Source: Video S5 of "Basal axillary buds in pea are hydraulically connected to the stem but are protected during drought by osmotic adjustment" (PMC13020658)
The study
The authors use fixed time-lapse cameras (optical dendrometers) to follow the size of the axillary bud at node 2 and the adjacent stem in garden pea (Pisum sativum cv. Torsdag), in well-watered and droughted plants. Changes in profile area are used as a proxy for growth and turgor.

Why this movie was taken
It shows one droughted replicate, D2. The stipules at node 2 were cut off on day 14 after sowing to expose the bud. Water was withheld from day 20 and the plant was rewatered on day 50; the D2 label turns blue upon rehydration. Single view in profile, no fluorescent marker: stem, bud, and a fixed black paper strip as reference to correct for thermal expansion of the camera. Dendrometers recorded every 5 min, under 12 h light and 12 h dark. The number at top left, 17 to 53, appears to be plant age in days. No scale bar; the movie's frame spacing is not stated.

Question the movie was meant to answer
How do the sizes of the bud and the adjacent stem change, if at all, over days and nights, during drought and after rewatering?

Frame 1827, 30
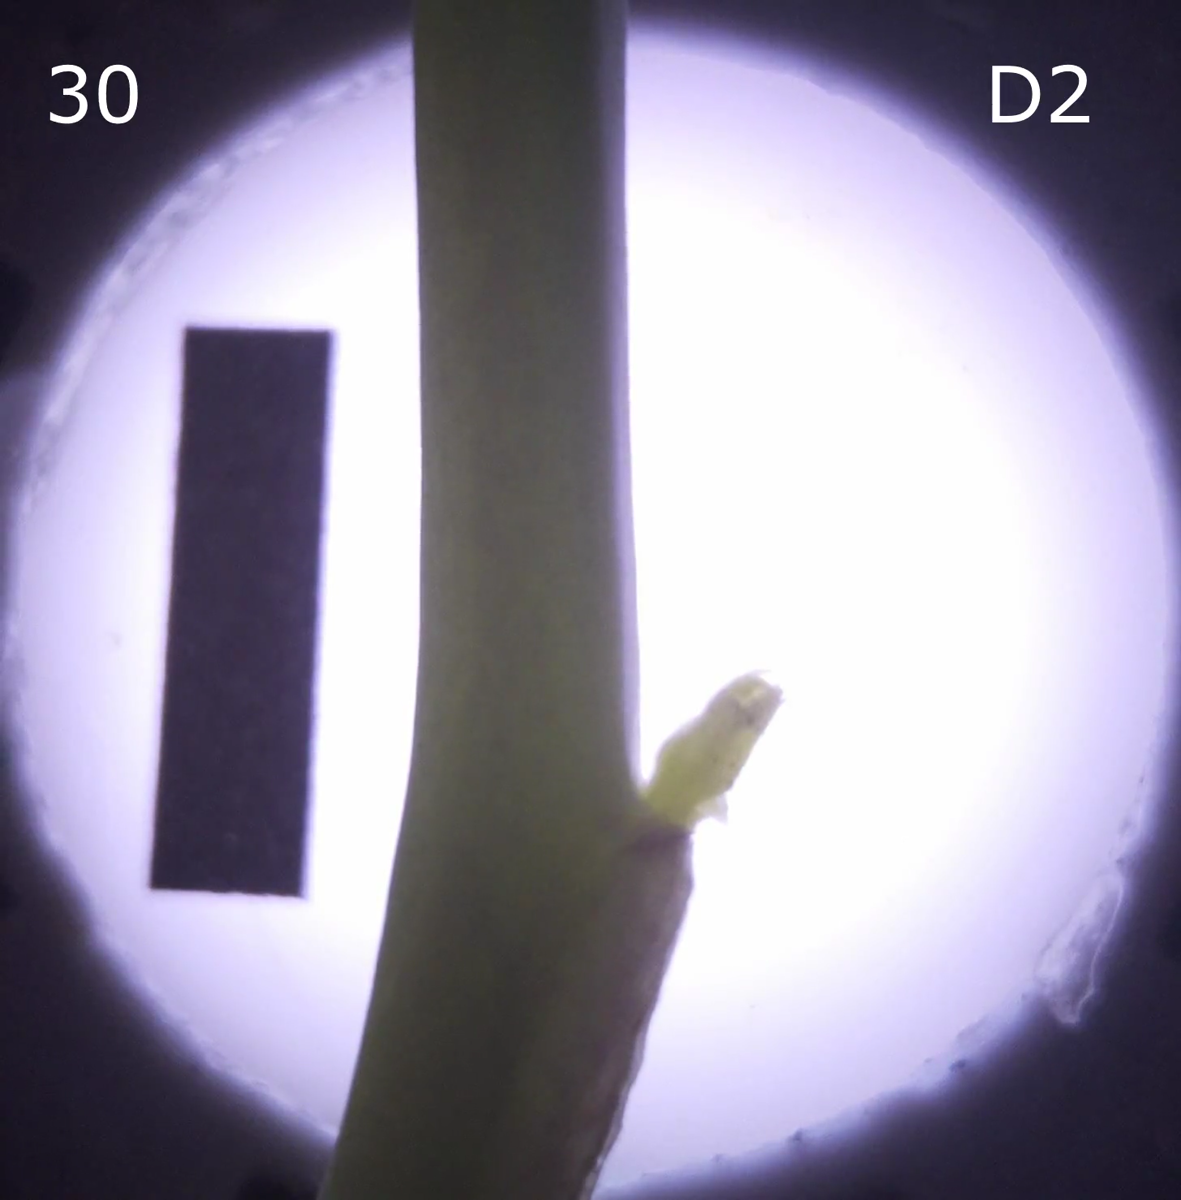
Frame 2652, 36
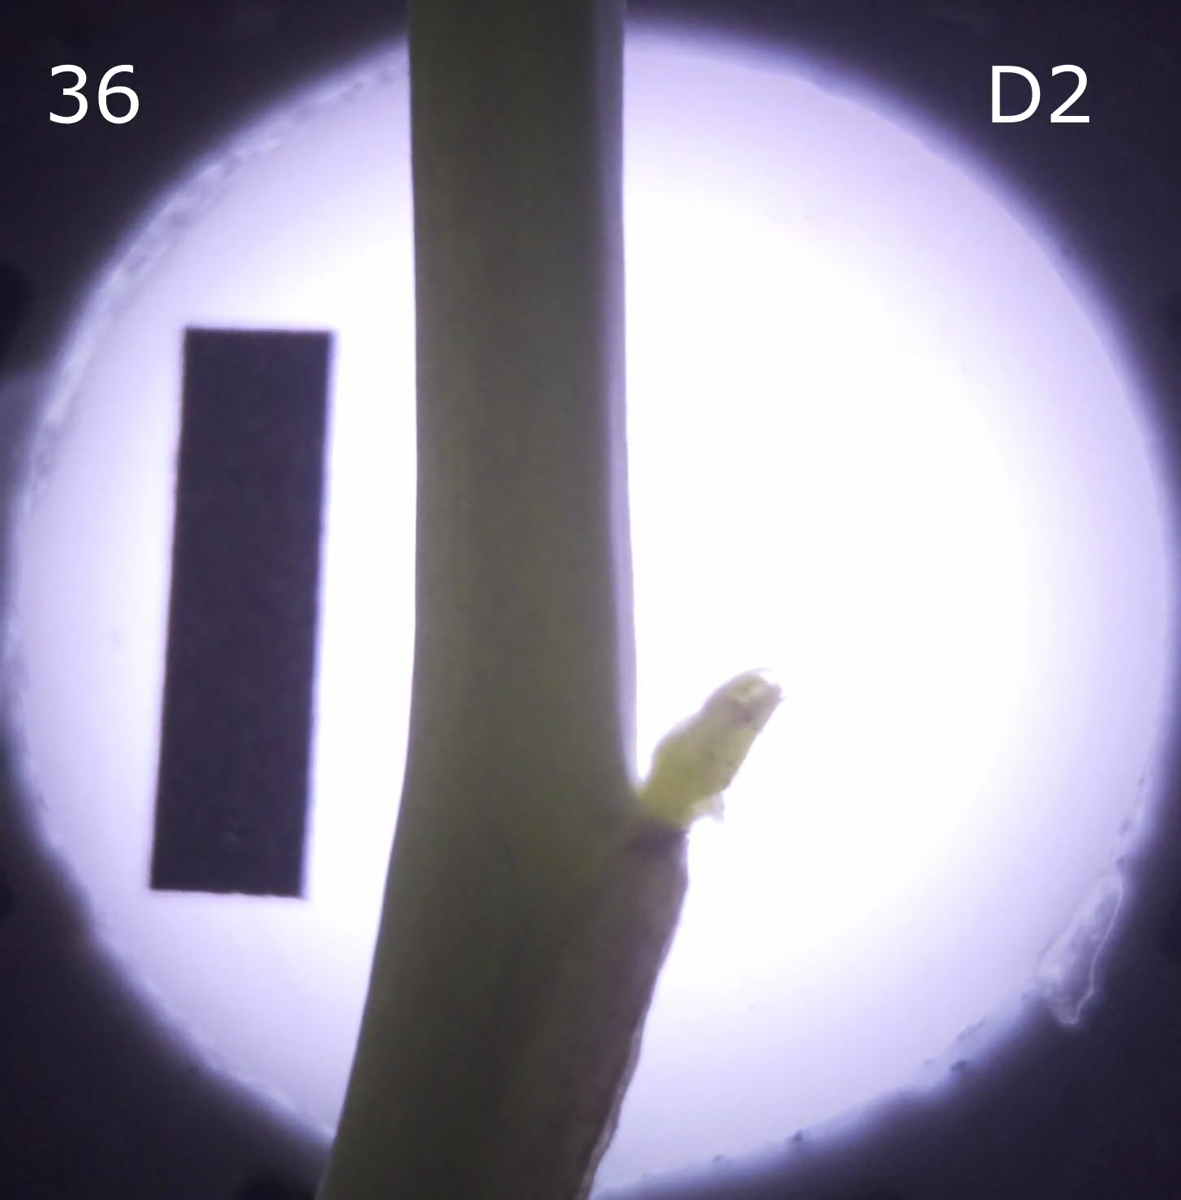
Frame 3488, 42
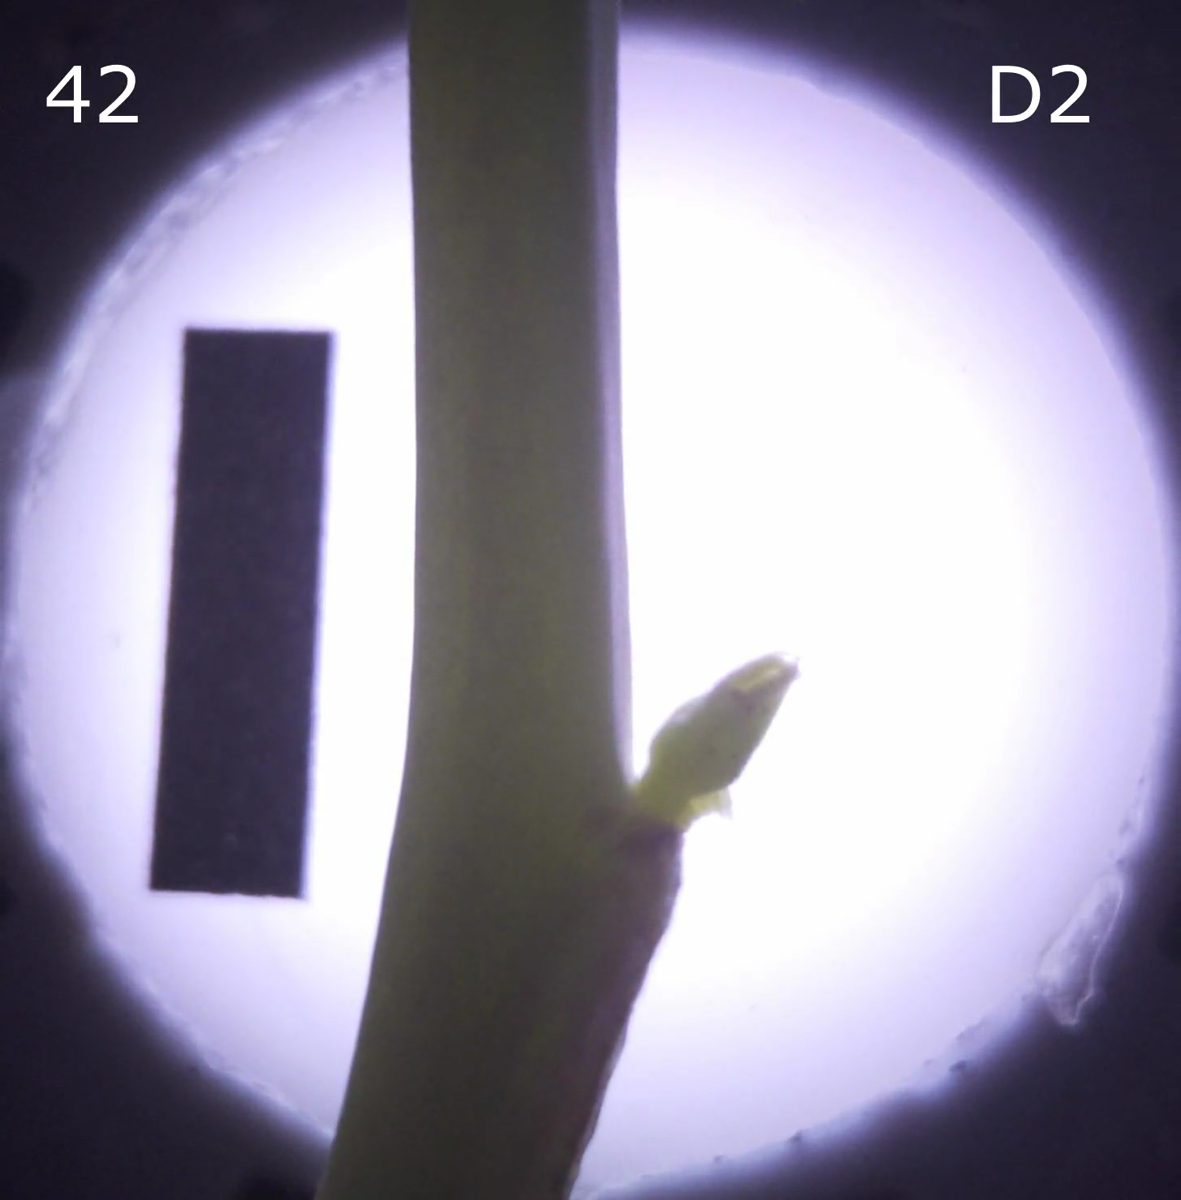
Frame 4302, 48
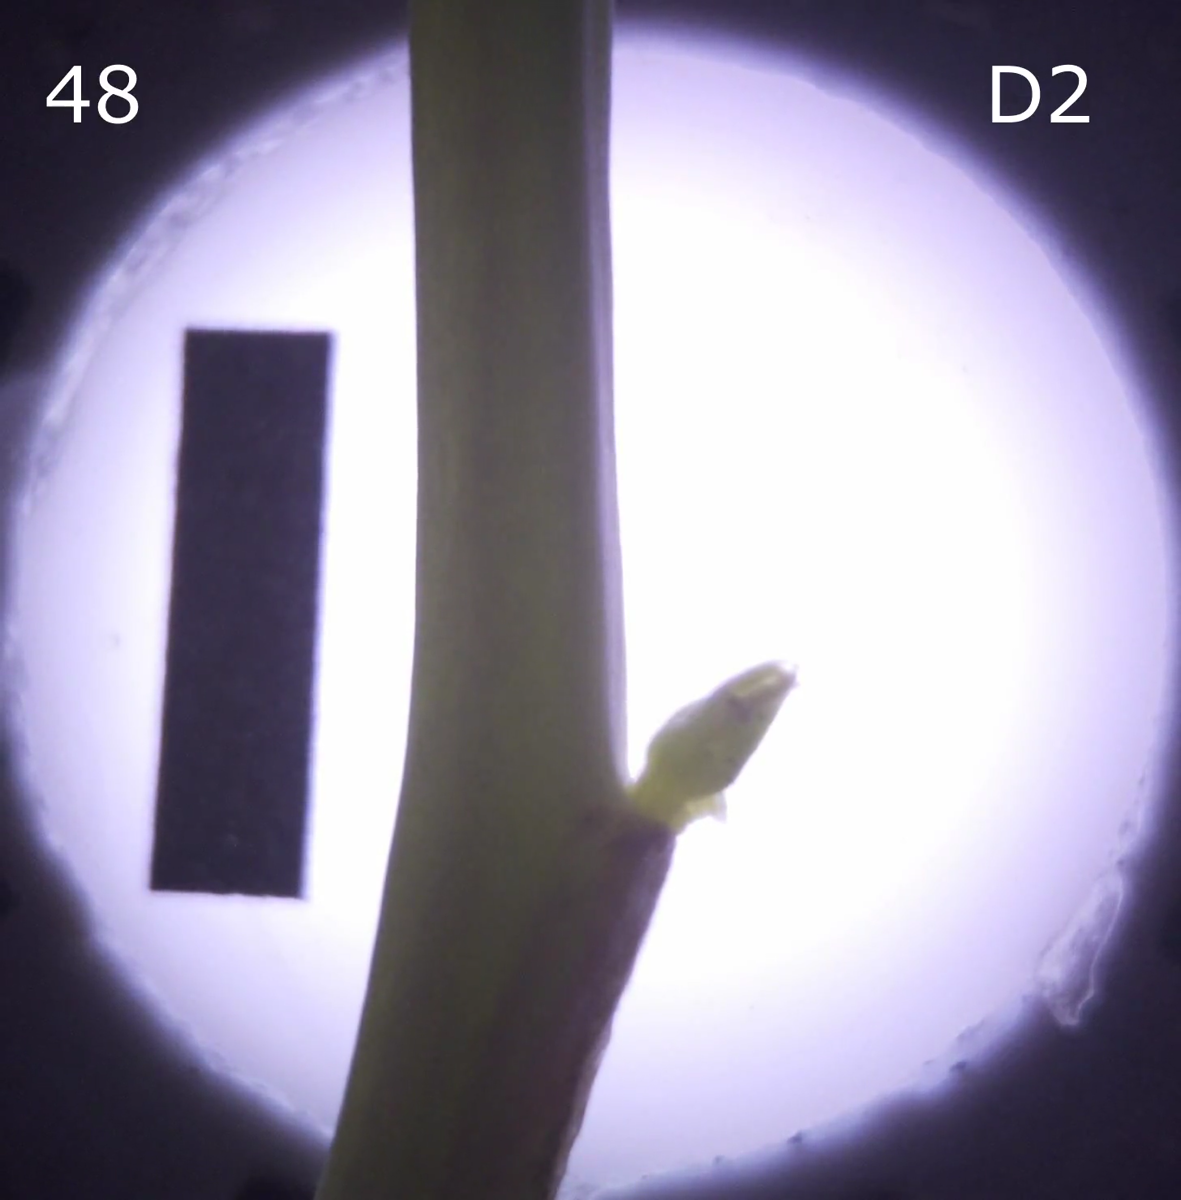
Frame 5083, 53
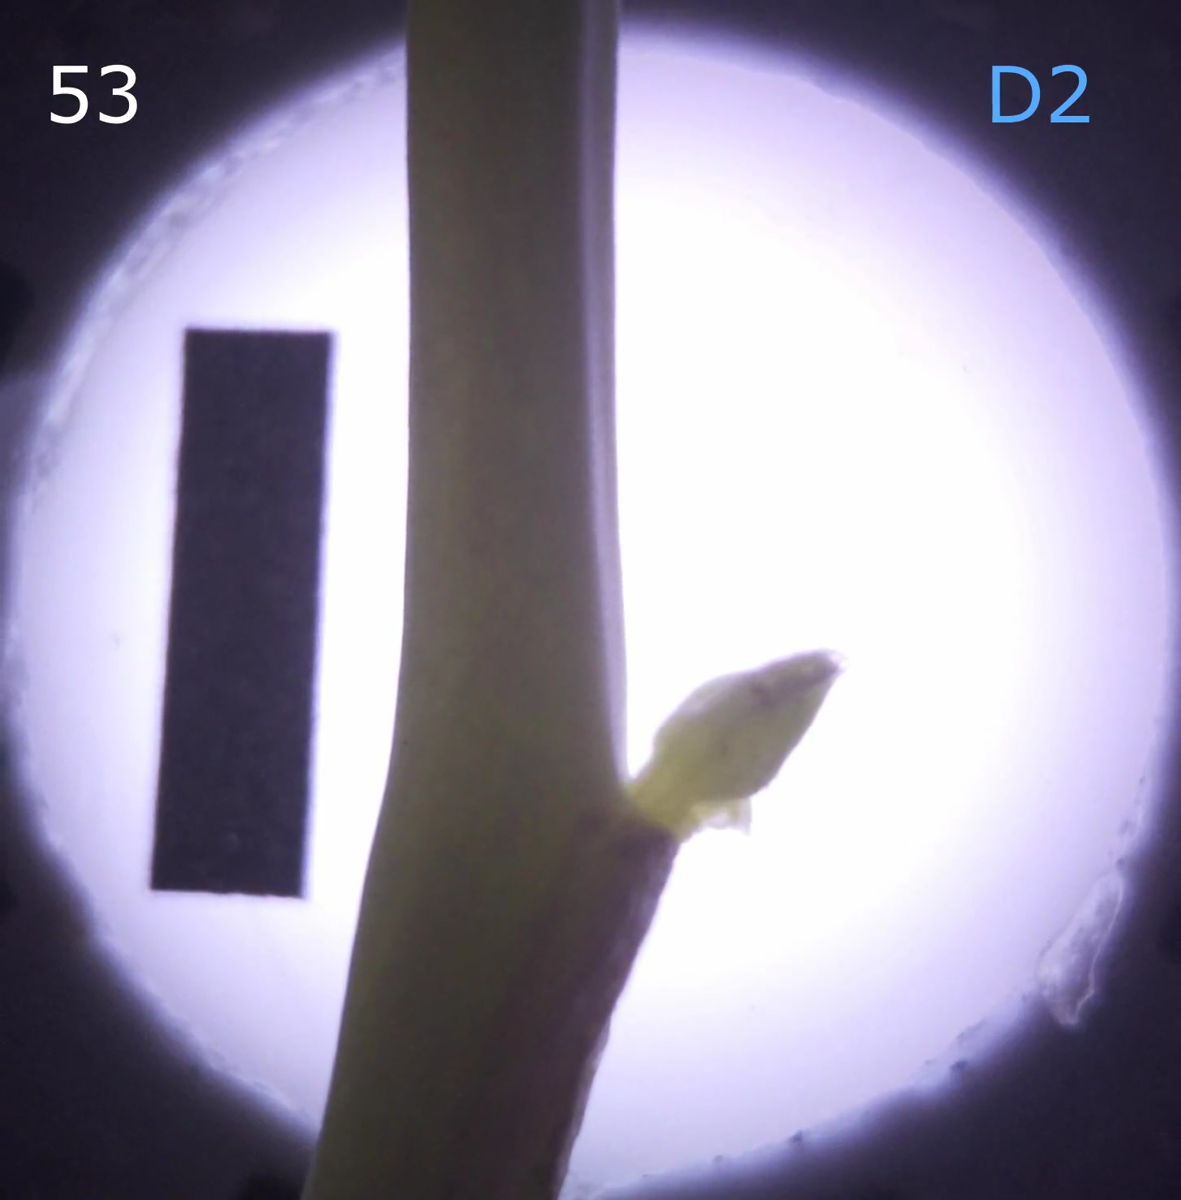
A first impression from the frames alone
The bud enlarges in mid-drought while the stem beside it is losing water. Frames show: the bud is flat for about 20 days, then from late day 37 to day 42 becomes about 17% longer and nearly 20% wider, while end-of-night stem width falls. Onset comes about three days after the stem reached its widest, without any watering. Established knowledge: expansion needs turgor above the wall yield threshold, so a net-draining stem is an unfavourable neighbour. Inference: the bud may have accumulated solutes or loosened its walls, or been partly released as the drying shoot tip lost auxin output and sugar demand. Water drawn from the stem store is also possible. Drought here may relieve bud restraint rather than deepen it.

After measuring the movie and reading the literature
Pea bud grows while its drying stem shrinks
During a drought, the small side bud of a pea plant grew by about a third while the stem next to it shrank; the source paper already reports this, and one of two watered plants checked made a similar jump a few days later, so drought may not be what set it off.

The test the drought reading most needed came out against it: one of the two watered plants I opened, W5, makes a similar bud step, 2-4 days later, beside a widening stem. What drives the step was not tested and cannot be from movies alone.

The observation itself is sound. A resting pea bud sits in the angle of a stem that is slowly running dry. In D2 it keeps one size for about twenty days, then from label day 37 to 42 gains about 30% in area, 18% in length and 15% in width, against a scatter near 1%. Meanwhile the stem's mean width falls 3%. The reference strip is steady, the bud turns by about a degree, and it visibly fills and greens. Greening inflates the gain at strict thresholds, but the inclusive one agrees with the first measurement. The delay after the stem's widest point is about five days, not three.

The pattern holds in 4 of 4 droughted plants measured, though D1's bud grows in width only. D5 was not opened; the paper's Fig. 2a plots it alike.

W5's bud gains 41-44% at four thresholds, reaching half by day 42.5, while its stem widens 4%; W4 shows no step then. W5 also turns about seven degrees, so part of its gain may be change of view. D1 had earlier bursts while its own stem was still growing. Both weigh against the idea that stem stall releases the bud. Age, approaching flowering or a shared glasshouse cue remain live.

How can a bud expand beside a draining stem? The paper's measurements on other plants show bud osmotic potential falling faster than xylem water potential, from which I infer rising turgor. That permits growth; it does not start it. Growth in fact stops while the differential widens, which hints at another brake, but W5's bud plateaus too without drought.

The source paper states that bud bursts came while stems contracted and plots it (Figs 1 and 2). Figs 3 and 4 were viewed; Fig. S1, which holds W5, would not open. The nearest general idea is that a growing stem holds buds back (PMC5671643). What is left as new is small: the W5 step, and the stop despite a widening differential. The finding is real, already published, and its drought-release reading is not established.

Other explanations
1. Age or developmental stage, shared with watered plants, 40%. For: W5 steps at days 39.2/42.5/43.5 and also greens; the paper reports bursts in watered buds and flowering in the last drought week; D1 had earlier bursts, around days 24-25 and 28-32, while its stem was still widening. Against: W5 is 2-4 days later and only 1 of 2 watered; W4 steps earlier, not then.
2. Drought stalls the shoot and frees sugar for the bud, 30%. For: in 4 of 4 droughted plants this step starts 3-5 days after the stem's maximum. Against: D1's earlier bursts and the W5 step came with expanding stems; no sugar, auxin or apex data.
3. Shared glasshouse cue, 15%. For: half-step days 37.8-40.1 in 4 of 4 droughted, 42.5 in W5; the strips of D1, D3, D4 and W4 drop together by 0.4-1.0% between days 36 and 37 (0.2-0.4% in D2 and W5), which might be a temperature or handling change. Against: D3 and D4 begin at day 35, before it.
4. Passive uptake of stem water without growth, under 10%: the gain persists as the stem drains on.
5. Rotation, drift or threshold, under 5% in D2 (strip steady, orientation 1 degree, both axes enlarge). Weaker exclusion in D1 (width only) and W5 (orientation turns about 7 degrees).

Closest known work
PMC13020658 (opened, the source) is the nearest: same plant, same event, bud growth during stem contraction stated and plotted, osmotic adjustment given as the means. Left as new: only that 1 of 2 watered plants opened shows a similar step with an expanding stem, and that growth stops while the pressure differential widens; neither is discussed in the text read. PMC5671643 (opened, passages): review arguing that a growing stem inhibits buds; the passages give no drought test. PMC4763100 (opened, passages): drought makes extra oak shoots likelier, but after rewatering. PMC10231355 (abstract only): pea buds after decapitation, sugars. Searches returned no paper showing drought releasing pea basal buds; the search covers titles and abstracts only.

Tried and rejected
Drift and rotation in D2: rejected. Drought specificity: not upheld, 1 of 2 watered plants steps. Three-day lag: about five in D2. Apparent absence of the W5 step at threshold 200: that run picked the dark rim of the field; following the bud itself gives +42, +41, +44 and +44% at 120, 150, 180 and 200, the last two including a sliver of stem edge. D1 at 200 gives a smaller gain (+12%, against +19-20%), outline not inspected. Day/night folding of growth: confounded by elastic swelling. First segmentation of other movies failed; one D3 point near day 44 is a segmentation failure. Opening D5 refused, limit reached.

